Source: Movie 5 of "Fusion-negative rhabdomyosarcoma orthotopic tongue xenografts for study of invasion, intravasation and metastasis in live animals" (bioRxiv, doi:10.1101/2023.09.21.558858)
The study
The authors inject human fusion-negative rhabdomyosarcoma cells into the tongue of athymic nude mice, compare this site with hindlimb muscle and subcutaneous injection, and use intravital two-photon microscopy to follow the cells in living, anaesthetised mice.

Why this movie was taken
It is part of the short-term imaging of tumour cells together with the tongue vasculature. Green is cytosolic EGFP in the injected RD cells; white is blood vessels labelled with fluorescent anti-CD31 antibody injected into the tail vein 20 minutes before imaging. Single panel; each frame is a maximum projection of an image stack. The text places this imaging in the first week after injection (methods: 3-7 days); the exact day is not given. The printed clock runs from 0 to about 23 min 22 s. The caption gives '70 frames/s', probably meaning about 70 s between frames. Scale bar 15 µm.

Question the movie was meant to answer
What do the tumour cells do over some 23 minutes, in shape and position, relative to nearby blood vessels?

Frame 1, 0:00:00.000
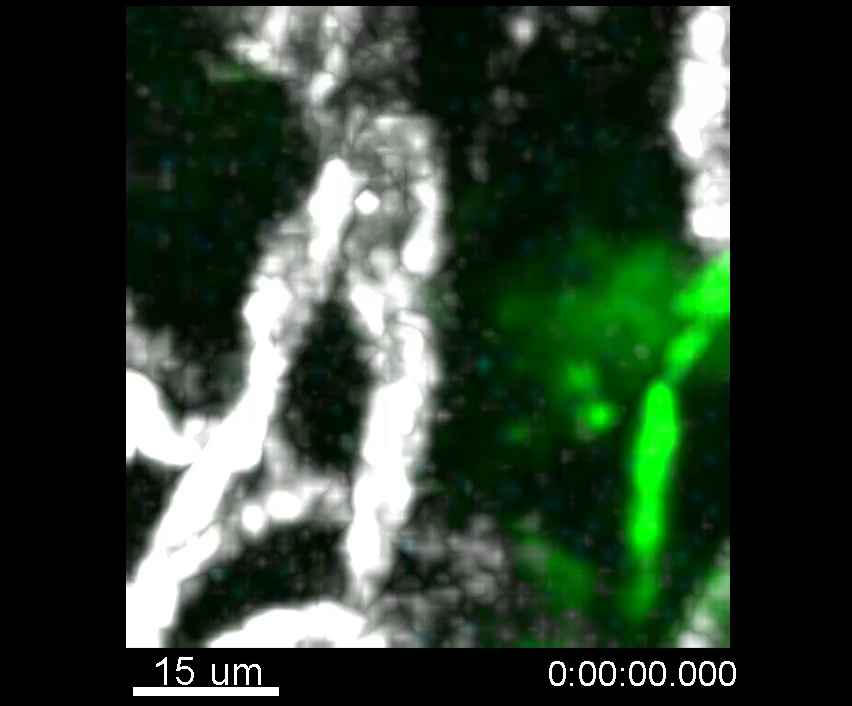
The tongue is densely packed skeletal muscle, fed by capillaries that run mostly alongside its fibres and join through cross-branches. Here the CD31 antibody, delivered through the blood, marks endothelium it could reach from the lumen: two microvessels about 5–7 µm wide that converge into an arch, with side branches, and another vessel segment near the tumour cells. The dark spaces between them are probably occupied by unlabelled muscle fibres and matrix. The patchy CD31 along some segments may reflect uneven antibody binding or depth, so gaps need not be breaks in the wall.

Into this tissue the authors placed human RD cells, muscle-lineage tumour cells that fill with cytosolic EGFP. One is drawn out into a slender body about 4 µm wide and over 20 µm long with its dim tail, joined by a narrow, beaded neck to a brighter mass beside the nearby vessel. This could be one cell with a long process or two cells end to end. Such a shape suggests squeezing along a confined track, perhaps between fibres, but a single frame cannot show movement. The dim, broad EGFP signal is probably another cell or part lying deeper, and the small round spots could be protrusion tips or fragments.

The test is whether these cells extend, retract or travel relative to the vessels over 23 minutes; in a projection, overlap does not prove contact.

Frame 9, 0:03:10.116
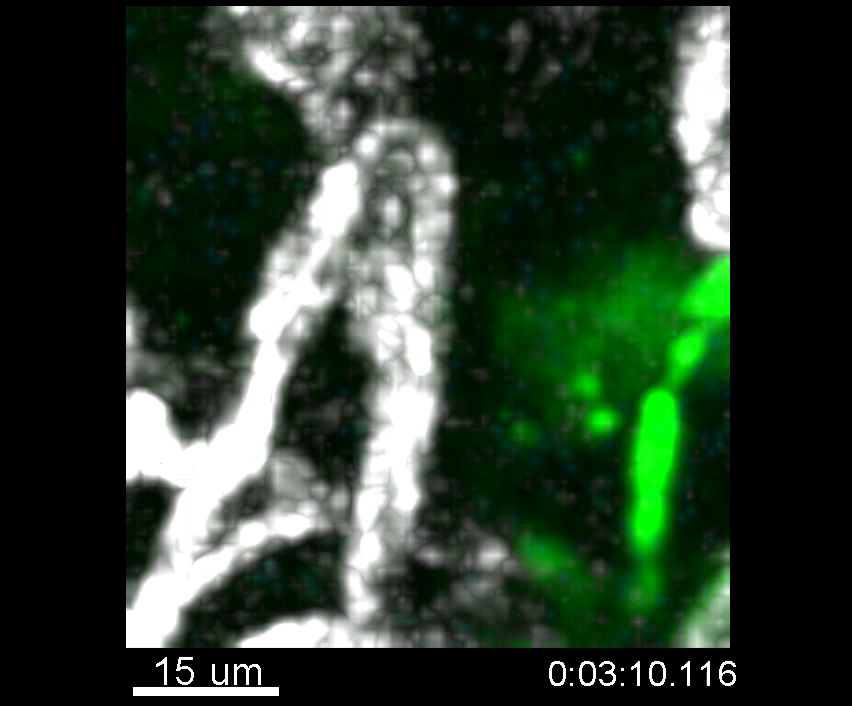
The RD cells stay put over these three minutes: the slender cell keeps nearly the same length and its place between the vessel segment and the dim, deeper EGFP signal. Its upper end shifts by less than 1 µm, but the small EGFP spots shift by about as much, so the tissue is probably settling slightly, with no sign of crawling. The cell's tip looks blunter, and the bead in its narrow neck looks rounder and more separate. Cytoplasm may be redistributing along a confined process, but a small focus change could look the same. The EGFP spots persist as a pair, which makes them real structures, though still unidentified.

The cross-branch that first looked like separate beads now reads as a continuous thin vessel, supporting uneven CD31 signal over breaks in the wall. The two converging microvessels keep their arch, perhaps a capillary loop, although projection could merge vessels at different depths.

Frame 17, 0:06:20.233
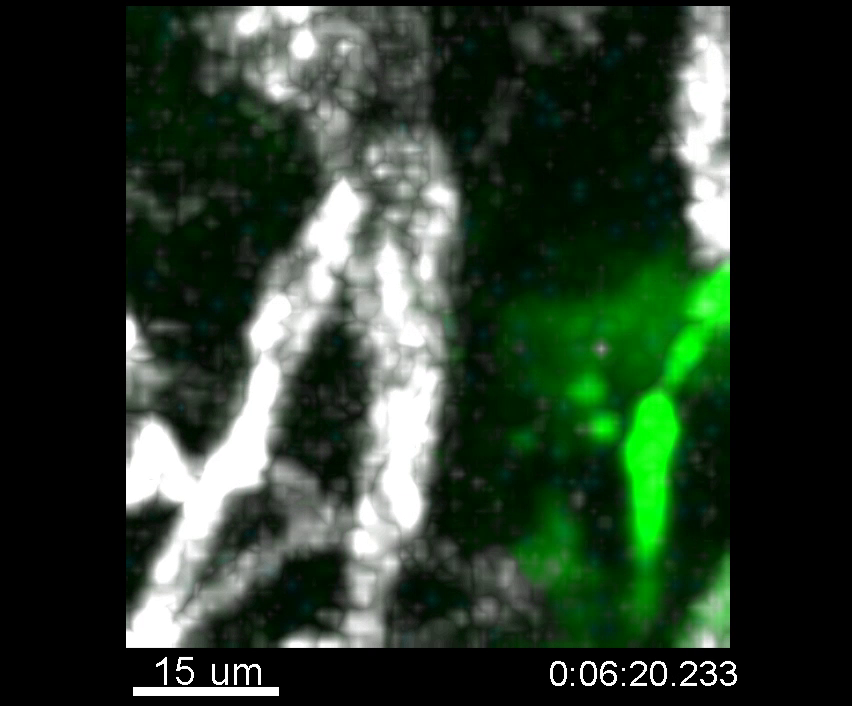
The slender RD cell is changing shape without travelling. Its nearly even rod becomes a club: the part next to the beaded neck swells from about 4.5 to 5.5 µm, while the far end narrows to a taper and total length barely changes. The swelling builds stepwise from about 4:45 and persists, so cytoplasm is probably shifting toward the neck, perhaps driven by actomyosin contraction at the narrowing end. Rotation of a flattened cell could give a similar outline. The bead in the neck also lengthens toward the brighter mass near the vessel, which fits material moving along this link, though flow itself isn't visible.

The vessel segment beside that mass shifts by about 1 µm, as does the capillary arch, so tissue movement explains most displacement here. The CD31 cross-branch fades, recovers partly and fades again, which suggests wavering focus over vessel remodelling. That urges caution, but the cell's change is steadier than this flicker. The paired EGFP spots remain in place, showing no migration.

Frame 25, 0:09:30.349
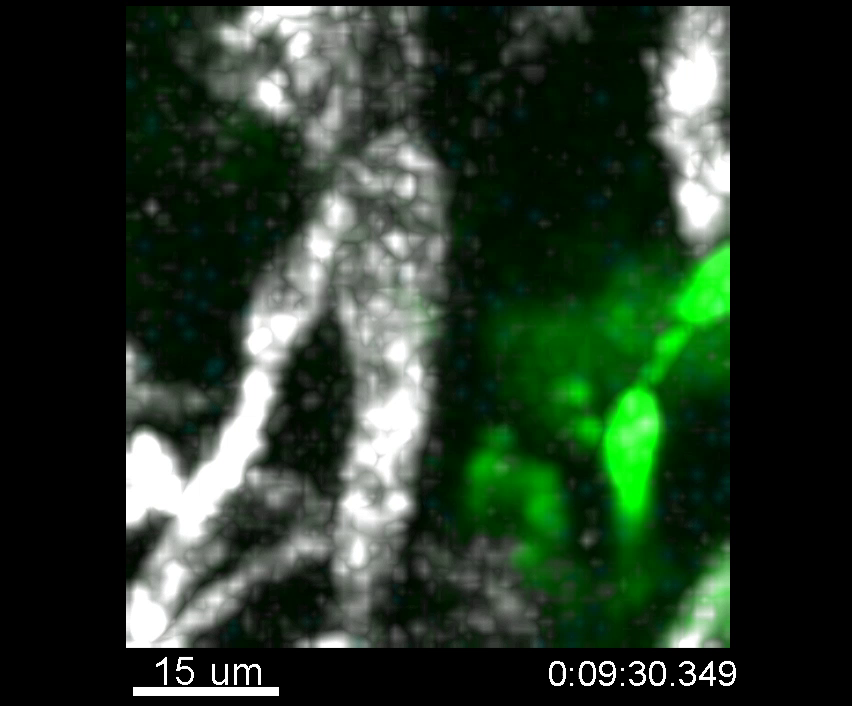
The slender RD cell is pulling itself into a teardrop without leaving its place. Its bright body shortens from about 17 to 13.5 µm while the swollen part stays about 5.5 µm wide. The far end is drawn in or thinned, leaving a dim tail, which supports cytoplasm gathering toward the neck, probably by cortical actomyosin contraction. The neck thins but holds, so the link to the mass beside the vessel persists. The body doesn't widen to match its shortening, so part of the tail may have tilted out of the imaged depth.

Between this cell and the capillary arch, a hazy EGFP patch resolves from about 7:10 into a hooked structure and persists, with more than twice the EGFP signal of 6:20 by 9:30. It could be another RD cell extending a process, but CD31 brightness and texture in the arch change at the same time, so a depth shift may simply have revealed it. A dark gap of about 4–5 µm still separates it from the arch.

The paired spots, neck and nearby vessel shift together by 1–2 µm, so the tissue is moving and the cells are not migrating. That shift also exposes more of the bright mass, so its apparent growth isn't evidence of inflow.

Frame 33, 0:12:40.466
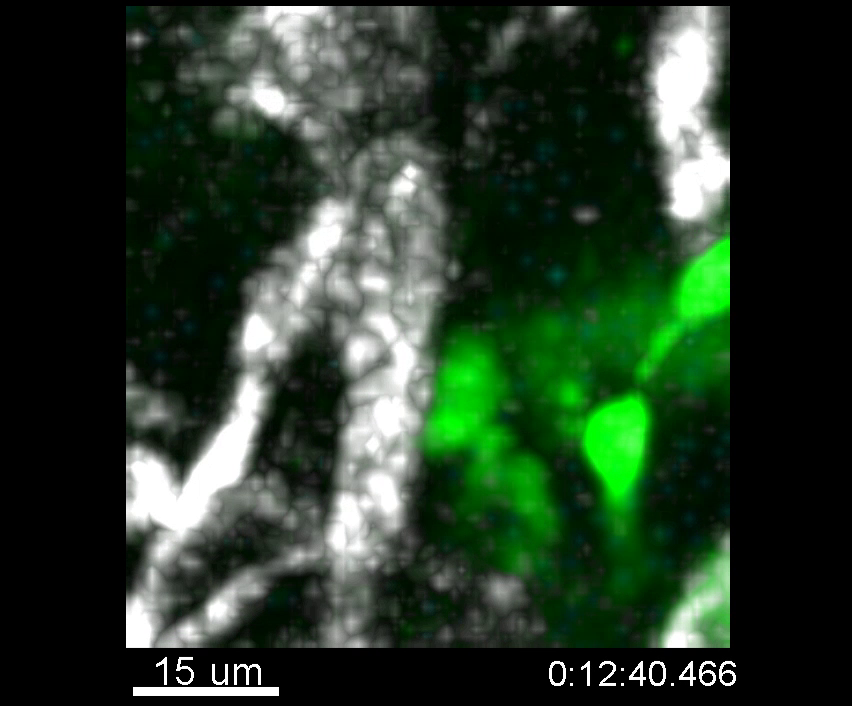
EGFP-filled tumour-cell material is now pushing out a broad lobe toward the vessel. The hooked structure near the capillary arch gains a lobe about 8 µm wide and 12 µm long, which appears between 10:42 and 11:05, closes the dark gap in projection, then brightens and lengthens along the capillary through 12:40. The arch moves less than 1 µm, so sideways tissue drift cannot explain this. The blunt shape and sudden start would suit a pressure-driven, bleb-like extension. However, the hook does not dim as the lobe fills, so the cytoplasm is not visibly drawn from it. The material more likely rises from a part of the cell outside the imaged depth, or belongs to a second cell moving in past the hook. The lobe abuts the CD31 outline, but contact is unproven and nothing crosses the wall.

The teardrop cell keeps rounding up: its body shortens from about 13.5 to 10.5 µm and widens to about 6.5 µm, favouring contraction over the tilting I suggested earlier. The rounding is lopsided, with one flank bulging until it meets the lower of the paired EGFP spots in projection, closing a gap that was several micrometres at the start. Its neck now fades before reaching the body, so the link is either very thin or broken.

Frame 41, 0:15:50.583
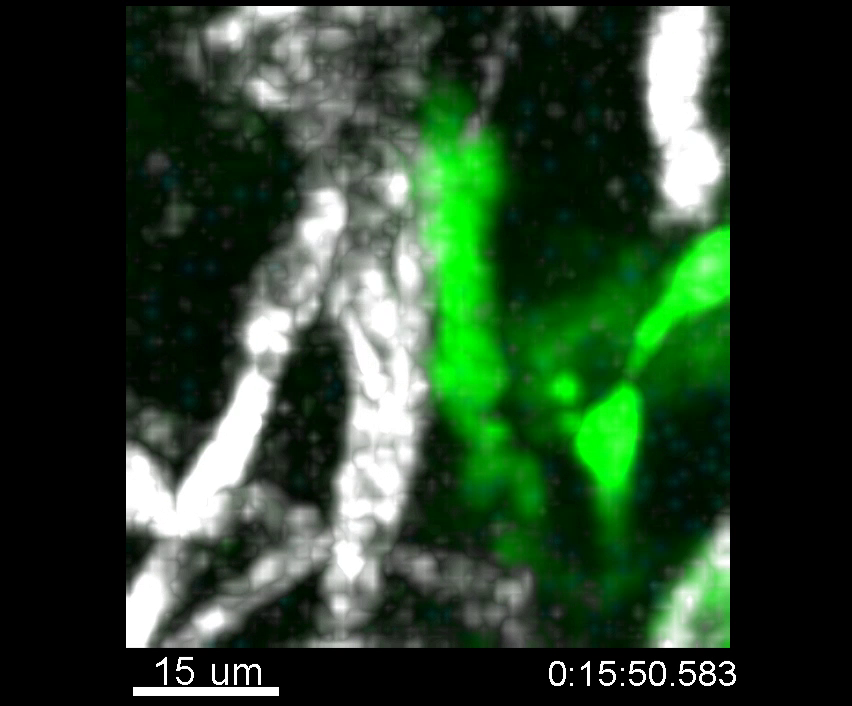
The RD material beside the capillary arch is stretching out along the vessel, its lobe becoming a column about 7 µm wide and over 30 µm long. Its front advances about 20 µm between 12:40 and 14:15, in two steps of roughly 13 and 7 µm, then about 5 µm more by 15:50. The column's EGFP roughly triples, while the rear hook dims by less than a fifth and accounts for only a small part of that gain. Most of the cytoplasm therefore enters from outside the imaged depth, as if a cell were climbing into view along a soft path between capillary and muscle fibre. At roughly 9–16 µm/min the advance is in the range of confined, contractility-driven bleb migration (about 17 µm/min in zebrafish progenitors, against 4 µm/min for their lamellipodial mode; PMC4328143), which makes pressure-driven extension plausible, though no force is reported here. A side branch becomes clearer, so some depth shift may contribute, but the arch shifts by less than 0.5 µm and its CD31 brightness barely changes during the burst. The column hugs and partly overlaps the vessel edge in projection, which doesn't show entry.

The teardrop cell stops rounding, holding about 11 by 6–7 µm, its bulging flank still against the lower spot. Its neck thickens and again nearly meets the body across a faint bridge, so the break I suspected is less likely.

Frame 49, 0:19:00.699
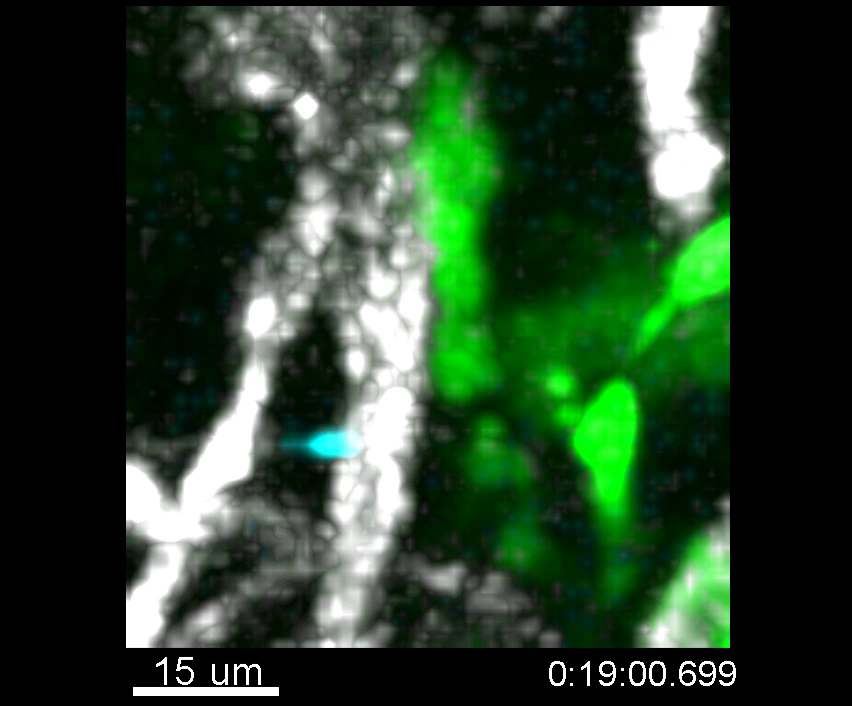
The RD material beside the capillary arch has largely spent its burst. Its front gains only about 3 µm in three minutes, while the vessels shift by about 1 µm or less. Behind the column the connection thins until, between 18:36 and 19:00, a dark gap separates it from dim EGFP patches. A stretched rear that finally thins out or parts from the column would look like this. But the column is not gaining what the connection loses: its total EGFP falls by more than a tenth, and the nearby CD31 branches blur as the gap opens. A depth change could therefore hide an intact link, or the patches may have been a separate cell all along. The column stays alongside the vessel, with no sign of entry.

The teardrop cell is lengthening again, from about 11 to 13 µm, with a brighter, longer tail. Its rounding was therefore reversible, probably through cortical relaxation and cytoplasm refilling the tail. Its flank still touches the lower spot in projection, and its neck thins again.

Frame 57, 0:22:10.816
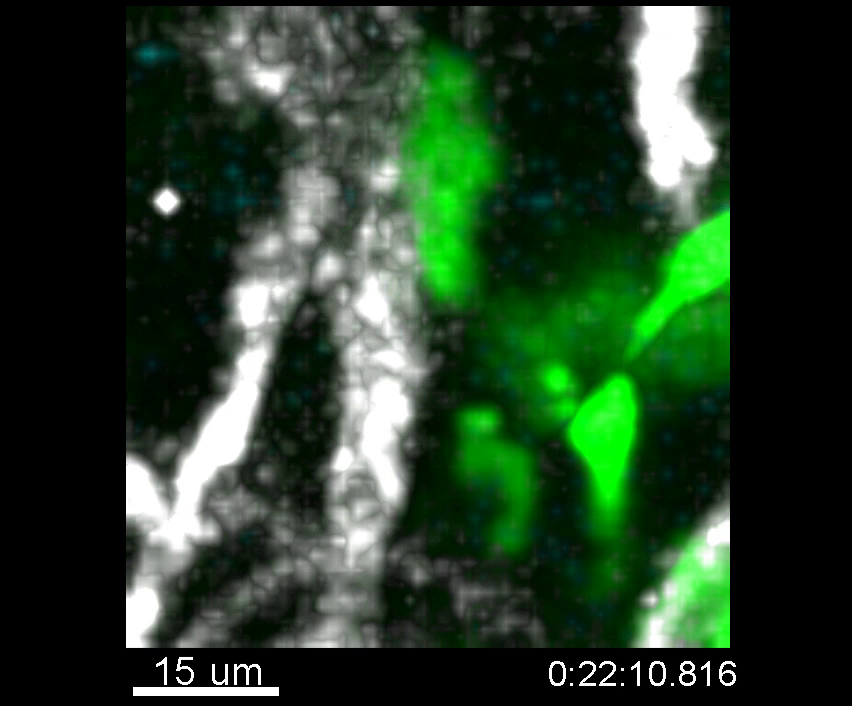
The column of RD cytoplasm beside the capillary arch is shortening from the rear while its front holds, from about 36 to 27 µm. Its front moves less than 1 µm relative to the tissue, but its trailing end recedes nearly 10 µm, mostly after 20:12, and the gap behind it widens from about 1.5 to 10 µm. Rear actomyosin contraction after the forward burst could pull the trailing end in, but it should gather cytoplasm into what remains. Instead the column neither widens nor brightens, and it loses about a fifth of its EGFP signal. Part of the cell has therefore probably moved or tilted out of the imaged depth, which fits the CD31 dimming along the arch limb. The column's midpoint shifts along the vessel, without visible entry, but that need not mean its bulk has travelled.

The EGFP patches left behind stay in place and join into a brighter hook, much like the one present before the column extended. A uniform loss of focus would not do this, so a hidden intact link is less likely. The hook may be a second cell that stayed throughout, a shed piece, or a rear held by an unseen tether.

The teardrop cell keeps its length, tail and place, while its neck thickens again, so this link fluctuates.

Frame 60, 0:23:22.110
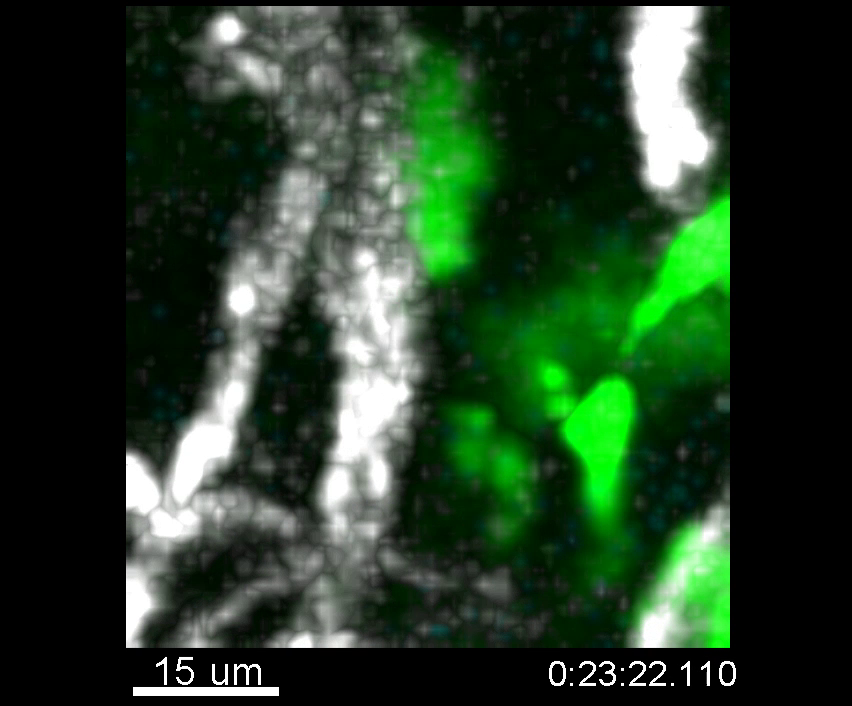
The RD cell beside the capillary arch may still be drawing in its rear: the trailing end withdraws about another 2.5 µm, all in the last time point, while the front stays put and neighbouring structures shift only about 0.5 µm. This time, though, the column dims as it shortens, the hook left behind fades into patches, and CD31 brightness redistributes along both limbs of the arch. A depth shift could therefore explain much of this change, and the hook's earlier brightening is weaker evidence for real separation than I suggested.

The teardrop cell holds its length, tail and place, and its faint link to the mass near the vessel remains unresolved. A further EGFP-filled body, edged by CD31, persists at the field's margin, but a projection cannot tell inside the vessel from beside it.

Over 23 minutes these RD cells mostly reshape in place. One probably extends along a capillary, perhaps moving its bulk; none visibly crosses a vessel wall.

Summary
Human RD cells sit among what are probably unlabelled tongue muscle fibres, beside CD31-marked capillaries, so they must fit narrow spaces between fibres and vessels. EGFP fills their cytoplasm and reports their shape. One slender cell becomes a club by 6:20 and a compact teardrop by 12:40, one flank bulging until it meets a small EGFP spot in projection, then partly lengthens again by 19:00. It keeps the same neighbours, so it is probably contracting and relaxing its cortex rather than crawling.

Beside the capillary arch, EGFP-filled material extends a lobe from about 11:00. Its front advances about 20 µm between 12:40 and 14:15, making a column over 30 µm long by 15:50. The column then stalls. Its rear separates in projection around 19:00 and recedes, leaving about 24 µm at 23:22. The column's EGFP triples between 12:40 and 15:50, far more than the dim hook behind it gives up, then falls by roughly 40%. Much of the cell therefore seems to enter and later leave the imaged depth. Pressure-driven extension could explain the burst, during which the arch barely moves; rear contraction is possible but not shown. The vessels drift several micrometres in total but keep their layout.

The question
The movie answers this partly. RD cells clearly change shape within minutes: compare the slender cell at 0:00, 6:20, 12:40 and 19:00. Most keep their neighbours, with shifts largely shared by the tissue. One cell probably extends along a capillary: its EGFP signal is absent from that edge at 6:20, appears as a lobe at 12:40 and is a long column at 19:00. At 23:22 the trailing end has receded while the front holds, but signal was lost as it did so, and net travel of the cell's bulk is unproven. Maximum projections and changing depth leave true displacement and contact uncertain. No cell visibly crosses a vessel wall.

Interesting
1. The column follows the capillary edge, and most of its cytoplasm has no visible donor. A cell may be climbing into view along a low-resistance path beside the vessel, or be guided by adhesion to it. Advance along the vessel is fairly likely, but guidance is a guess. Depth-resolved, faster imaging with labelled muscle and collagen would show where the material comes from, and myosin or integrin inhibition would separate the mechanisms.

2. The slender cell rounds and relengthens while its neck thins and thickens. This could be a contractile cycle with cytoplasm shifting along a process, or two neighbouring cells. Reversible shape change is well supported, continuity is not. A membrane marker, a myosin reporter and photobleaching on one side of the neck would test both.

3. An EGFP body edged by CD31 enters the field's margin more fully by 23:22, at least partly through drift. It could be a cell inside a vessel, a cell wrapped around one, or overlap. Confidence is low. Orthogonal sections with a lumen-filling dextran would show where it lies, and longer imaging could show whether it enters or leaves.

